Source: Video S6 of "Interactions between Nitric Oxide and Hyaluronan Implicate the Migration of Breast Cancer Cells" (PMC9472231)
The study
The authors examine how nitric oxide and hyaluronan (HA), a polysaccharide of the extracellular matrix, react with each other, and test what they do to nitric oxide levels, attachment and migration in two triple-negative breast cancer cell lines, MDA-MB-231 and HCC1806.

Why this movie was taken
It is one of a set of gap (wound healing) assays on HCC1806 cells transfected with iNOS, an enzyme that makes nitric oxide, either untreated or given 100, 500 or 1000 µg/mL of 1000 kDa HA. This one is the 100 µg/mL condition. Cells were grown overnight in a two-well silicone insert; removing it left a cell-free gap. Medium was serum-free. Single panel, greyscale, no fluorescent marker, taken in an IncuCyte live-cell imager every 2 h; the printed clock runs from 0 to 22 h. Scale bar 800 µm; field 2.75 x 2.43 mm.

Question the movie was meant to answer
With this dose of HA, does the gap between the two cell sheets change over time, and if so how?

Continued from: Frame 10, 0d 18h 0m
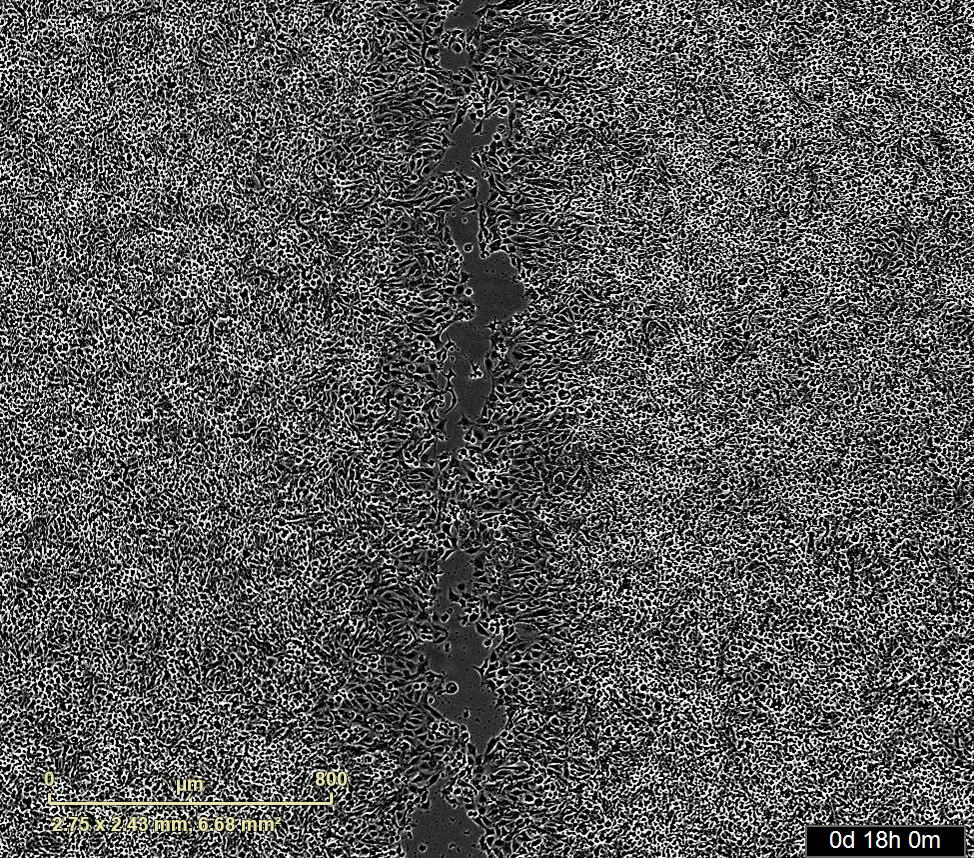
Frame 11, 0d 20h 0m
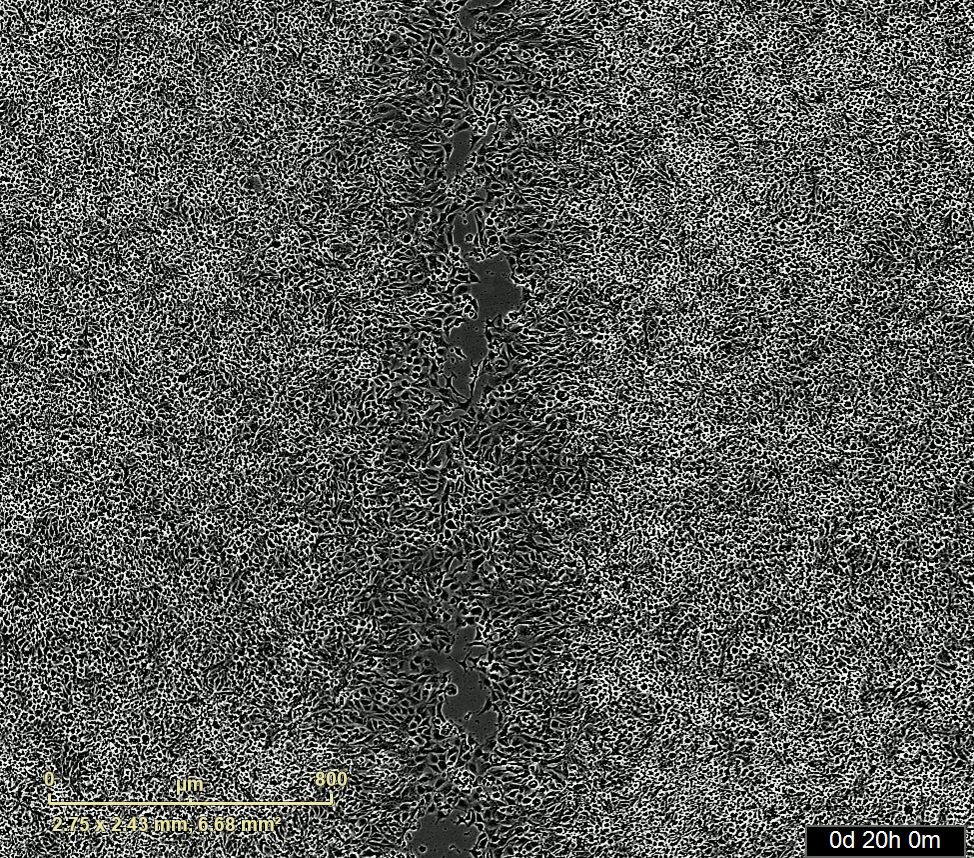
The sheets are now closing the gap mainly by lengthening their contacts, and the bare area has halved within 2 h. The bridge below mid-height has spread along the gap in both directions to about 600 µm, covering most of the island beneath it except for small bare slits, and the contact near the bottom has also more than doubled in length. At the narrow ends of islands cells need to crawl only a short way to meet, which probably explains this zippering.

The deep upper bay still spans about 135 µm at its widest, but cells are entering it from both sides: its own margin has gained about 10–20 µm, at least as much as in the previous interval. In other epithelia, recessed stretches of a gap edge carry actin cables and advance fastest (PMC4510701). This recess has instead lagged, which gives no support for a purse-string there, though actin is not imaged.

Where the clump of rounded bodies lay, a long thin cell now stretches along the island, with a small splayed cell nearby. Some of the clump may have respread, making wholesale death less likely, though neighbours could have crawled in. The front has reached the largest rounded body, still unspread. Cells in the bridge remain loosely packed.

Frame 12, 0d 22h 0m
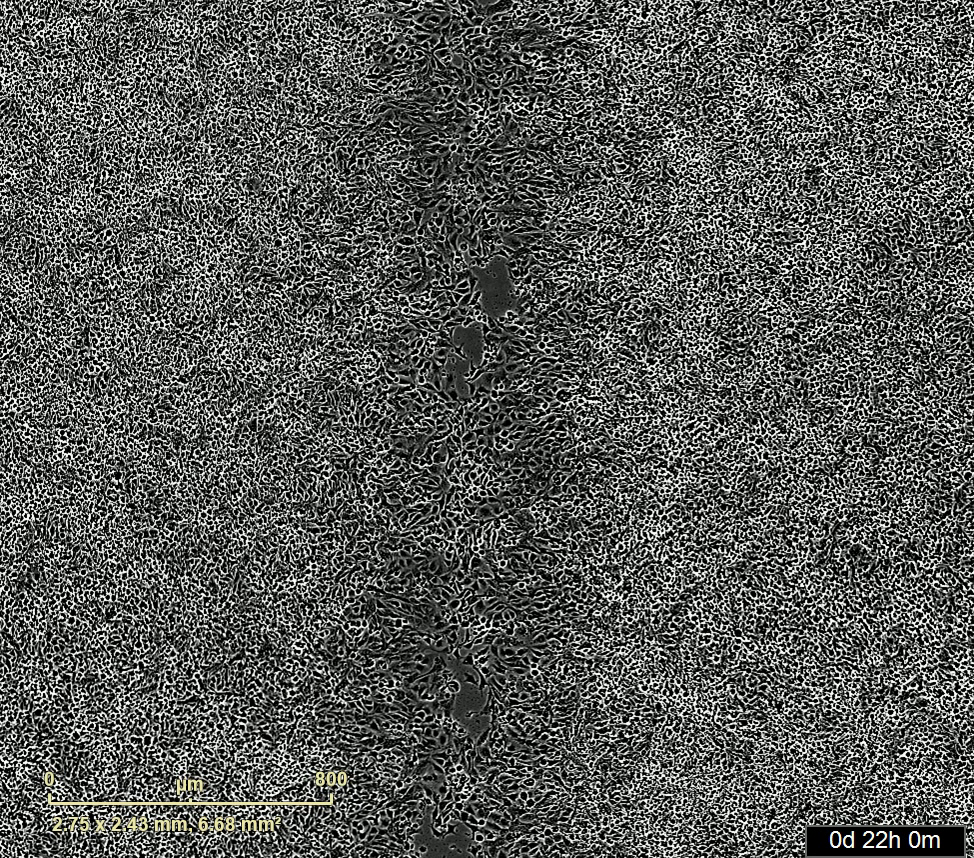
The two sheets have nearly completed closure, with cells now covering at least 95% of the original gap. Several islands in the upper third have filled within 2 h, leaving one joined stretch roughly 700 µm long there and another below mid-height. A cell bridge now separates the deep upper bay from the island beneath it. What remains bare is mainly four islands and a sliver at the top edge.

The deep bay keeps narrowing from both sides at its usual slow pace, to about 80–110 µm across, its own margin gaining roughly 10–20 µm again. Long cells curve along part of the lower island's rim, which could reflect rim tension as well as crawling. The largest rounded body still looks unspread.

The former gap holds larger, looser cells, packed roughly 30% less densely than the deep sheets. This supports spreading and crawling into the space. Yet the flanking sheets have not measurably thinned overall, so division may have added more than a few cells; no cell was followed through mitosis. At this HA dose migration is sustained for 22 h; whether HA or nitric oxide changed its speed needs the other conditions.

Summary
Two confluent sheets of iNOS-transfected HCC1806 cells closed most of a 430–450 µm gap in 22 h by collective migration. At 0 h the margins were packed and nearly straight. By 2 h border cells had begun to advance locally, and both sheets then moved as cohesive, uneven fronts, each gaining about 8 µm per hour at first and about 12 µm per hour by 12–14 h (gap 275–360 µm at 6 h, 75–280 µm at 12 h). From about 8–10 h, cells up to 150–200 µm behind the border became larger, looser and elongated toward the gap. This fits edge cells pulling followers through junctions while followers crawl themselves, though junctions, actin and forces were not imaged. At 14 h three straits were down to 20–40 µm; by 16 h the sheets had joined at all three, leaving a chain of bare islands. Closure then spread along these contacts, like zippering, and through new bridges. At 22 h at least 95% was covered and four islands plus a sliver remained. Spreading and crawling clearly contributed; how much division added was not resolved.

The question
Yes: with this dose, assigned by file order, the gap narrows steadily and almost closes. Both sheets contribute, without overall stalling, but progress is patchy. The 0, 6 and 12 h frames show narrowing fronts; 16 h shows the first joining; 22 h shows near-complete but unfinished closure. About 40% of the bare area remained at 12 h and about 20% at 16 h. The movie therefore answers clearly whether and how the gap changes. It cannot by itself show whether hyaluronan or nitric oxide sped or slowed the cells, nor by what route: there is no nitric oxide readout, and it is one field. In the companion fields, one per condition and also assigned by file order, about 37% (untreated), 48% (500 µg/mL) and 17% (1000 µg/mL) of the bare area remained at 12 h. Those gaps began at clearly different widths, so the order does not establish a dose effect.

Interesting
1. One recessed stretch of margin in the upper half lagged persistently, gaining only about 30 µm by 12 h and then roughly 10–20 µm per 2 h, while cells opposite covered about twice the ground over the movie. In other epithelia recessed edges advance fastest, with actin cables (PMC4510701), so the lag is unexpected. Local crowding, poor adhesion or uneven iNOS expression could explain it. The lag is clear, its cause a guess. Test with actin, iNOS and adhesion staining, traction microscopy and replicate fields.

2. Leadership looked short-lived: the splayed cluster leading at 4 h drew back slightly by 6 h and was level with its neighbours by 8 h, and the triangular cell of 16 h had not advanced by 18 h while neighbours closed up behind it. Leaders may be a temporary state, ended when followers catch up, rather than a fixed cell type. Confidence is moderate, since 2 h steps prevent tracking. Test with sparse nuclear labels and 5–10 min imaging.

3. Cells in the former gap ended roughly 30% less densely packed than the deep sheets, yet the flanks did not measurably thin overall. A packed reserve spreading out may therefore not be the whole source, and division could have added cells even without serum. The packing difference is fairly sure; the cell balance rests on texture, not nuclei, so it is only a hint. Test by nuclear density maps, blocking division, and disrupting junctions.

